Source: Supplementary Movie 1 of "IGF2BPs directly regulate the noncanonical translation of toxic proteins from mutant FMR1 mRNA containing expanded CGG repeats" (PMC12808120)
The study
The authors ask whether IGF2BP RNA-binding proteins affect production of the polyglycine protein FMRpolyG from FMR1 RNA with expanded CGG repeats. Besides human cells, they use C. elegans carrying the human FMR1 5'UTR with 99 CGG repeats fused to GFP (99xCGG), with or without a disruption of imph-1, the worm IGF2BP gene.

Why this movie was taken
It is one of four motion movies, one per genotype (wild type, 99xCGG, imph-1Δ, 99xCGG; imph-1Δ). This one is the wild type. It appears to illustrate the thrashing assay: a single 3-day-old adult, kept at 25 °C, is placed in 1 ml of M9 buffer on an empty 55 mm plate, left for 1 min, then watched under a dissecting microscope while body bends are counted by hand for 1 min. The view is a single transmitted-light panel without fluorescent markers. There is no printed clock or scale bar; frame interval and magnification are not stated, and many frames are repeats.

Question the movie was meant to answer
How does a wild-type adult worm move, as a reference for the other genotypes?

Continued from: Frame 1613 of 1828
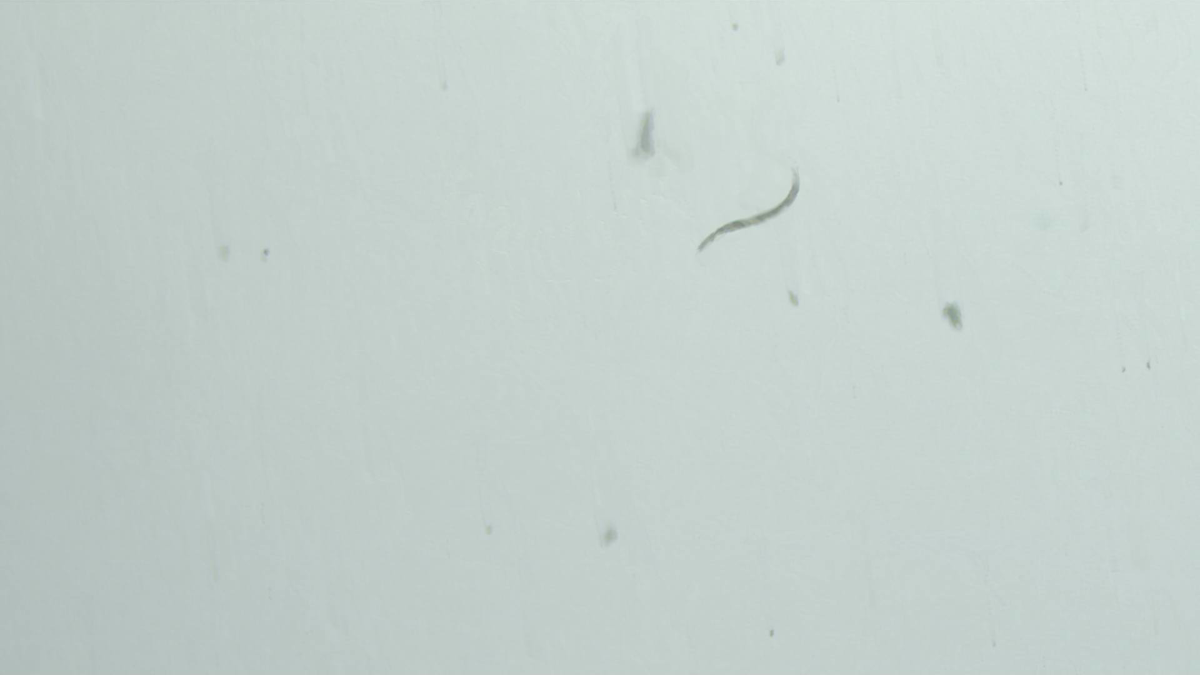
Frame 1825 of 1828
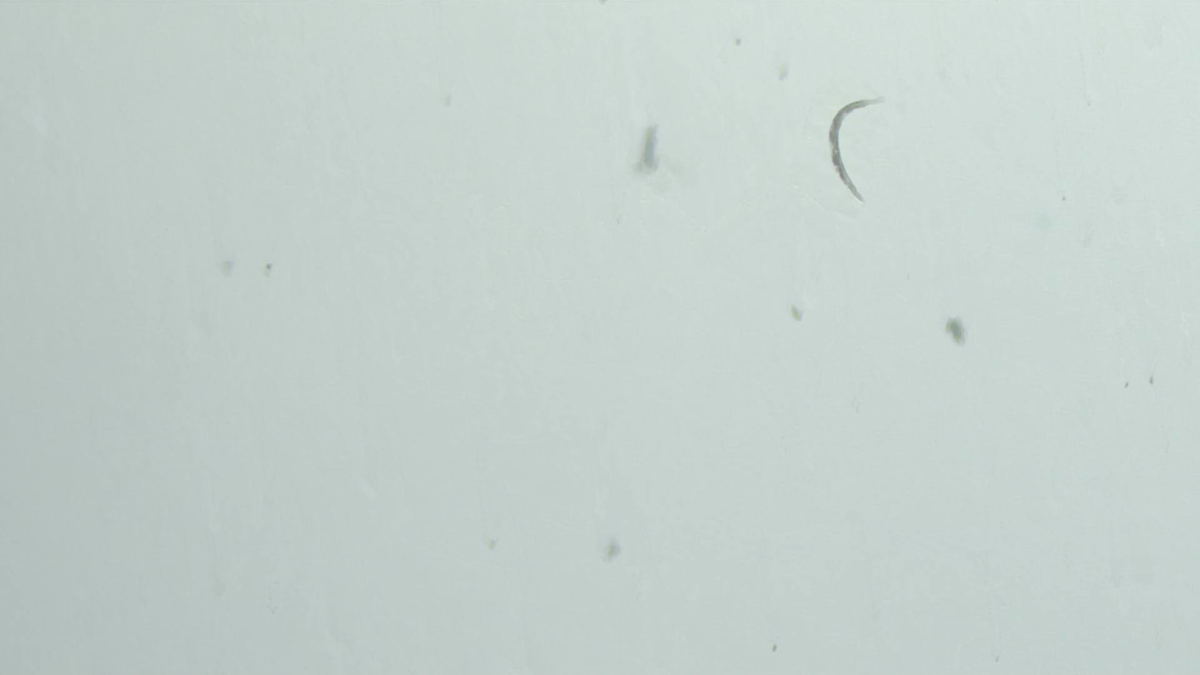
The worm swims forward to almost the end of the movie, so its motor circuit and muscle still produce full strokes toward both sides. Opposite S shapes, deep Cs to one side and shallower Cs to the other show continued alternation. Relative to the debris it gains about nine-tenths of a body length headward in nearly 10 cycles, close to a tenth per cycle.

Strokes vary more here. Most last about 19 to 23 movie frames and leave the path almost straight. The last three last about 23.5 each, the bends to the favoured side deepen, and the heading swings by nearly 50° that way. This repeats the earlier bursts, in which deeper bends, longer strokes and turning came together. Those slow strokes are therefore more likely steering than tiring, since each still carries the worm at least a tenth of its length.

No reversal, pause or clear fatigue appears. As a wild-type reference, the animal shows persistent, coordinated thrashing; how far 99xCGG or imph-1 loss alters it needs the other movies and counts.

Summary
The worm swims by sending bends from head to tail. In other work, cholinergic neurons excite muscle on one side while GABAergic neurons relax the other, and stretch feedback helps relay each bend backward. Here the head end, identified by the direction of travel and its blunter tip, turns first while the rear holds the old curve. A bend reaches the rear third about a third of a cycle after the head third, and posture passes from S to C to the opposite S and C (closely sampled in frames 129–173 and 273–285).

The worm completes about 88 cycles, averaging 20.7 movie frames each, and every cycle carries it about a tenth of its length forward. It first circles steadily to the right, by about 265° up to frame 490, with strokes of about 19–20 frames. The turning direction then reverses, and the heading swings about 335° to the left by the end. Much of this comes in bursts near frames 530–580, 720–770, 1165–1195, 1260–1330 and 1740–1810, when the left bends become deep, twice almost a ring, and strokes last up to 29 frames. Between bursts the path is nearly straight and strokes return to about 20 frames. There is no reversal, long pause or clear fatigue.

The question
This movie answers the question clearly for the style of movement and, with one assumption, for the rate. The wild-type adult makes continuous, alternating whole-body bends and swims forward to the end, without missing a cycle. If the movie runs in real time at 30 frames per second, it lasts 61 seconds, which fits the one-minute assay. The rate is then about 1.45 cycles per second, or roughly 175 single side-to-side bends per minute.

This is one animal, so the movie shows no spread between worms and cannot reveal effects of 99xCGG or imph-1 loss. For comparison, in a short stretch of the companion 99xCGG movie the single worm swings mainly its head while the rear holds its curve; the imph-1Δ worm still swims and also curls into rings. Those are also single animals.

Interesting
First, deeper left bends go with longer strokes across all 87 full cycles measured (correlation about 0.8), and the extra time falls mainly in the half-stroke toward that side. Stroke time shows no trend through the movie once bend depth is allowed for. A circuit that switches sides when stretch reaches a threshold, as modelled in other work [PMC8560089], might explain this if steering raises the threshold on one side. I am fairly sure of the pattern in this worm and unsure of the cause. Imaging calcium in head and ventral cord motor neurons during turns, then silencing candidates, would test it. Steering alone could also lower a thrash count, so counts from circling worms need care.

Second, the worm seems to turn in two ways. Its left turns grow with left bend depth (correlation about 0.8), although small turns follow it loosely. The early right turn happens with nearly equal bends and only a slight rightward curve of the head third. Head steering may drive the steady turn and whole-body bends the sharp ones, but body tilt could mislead. Confidence is low to moderate. Tracking the midline in many worms, with the vulva marking the ventral side, would help.

Third, advance per cycle stays near a tenth of body length (about 0.10 ± 0.015), even in the slow, deep strokes. Bend depth and advance could therefore reveal muscle or neural weakness that bend counts miss. I am fairly sure of the value in this worm, but its usefulness is a guess. Measuring rate, curvature and advance per cycle in many worms of all four genotypes would test it.

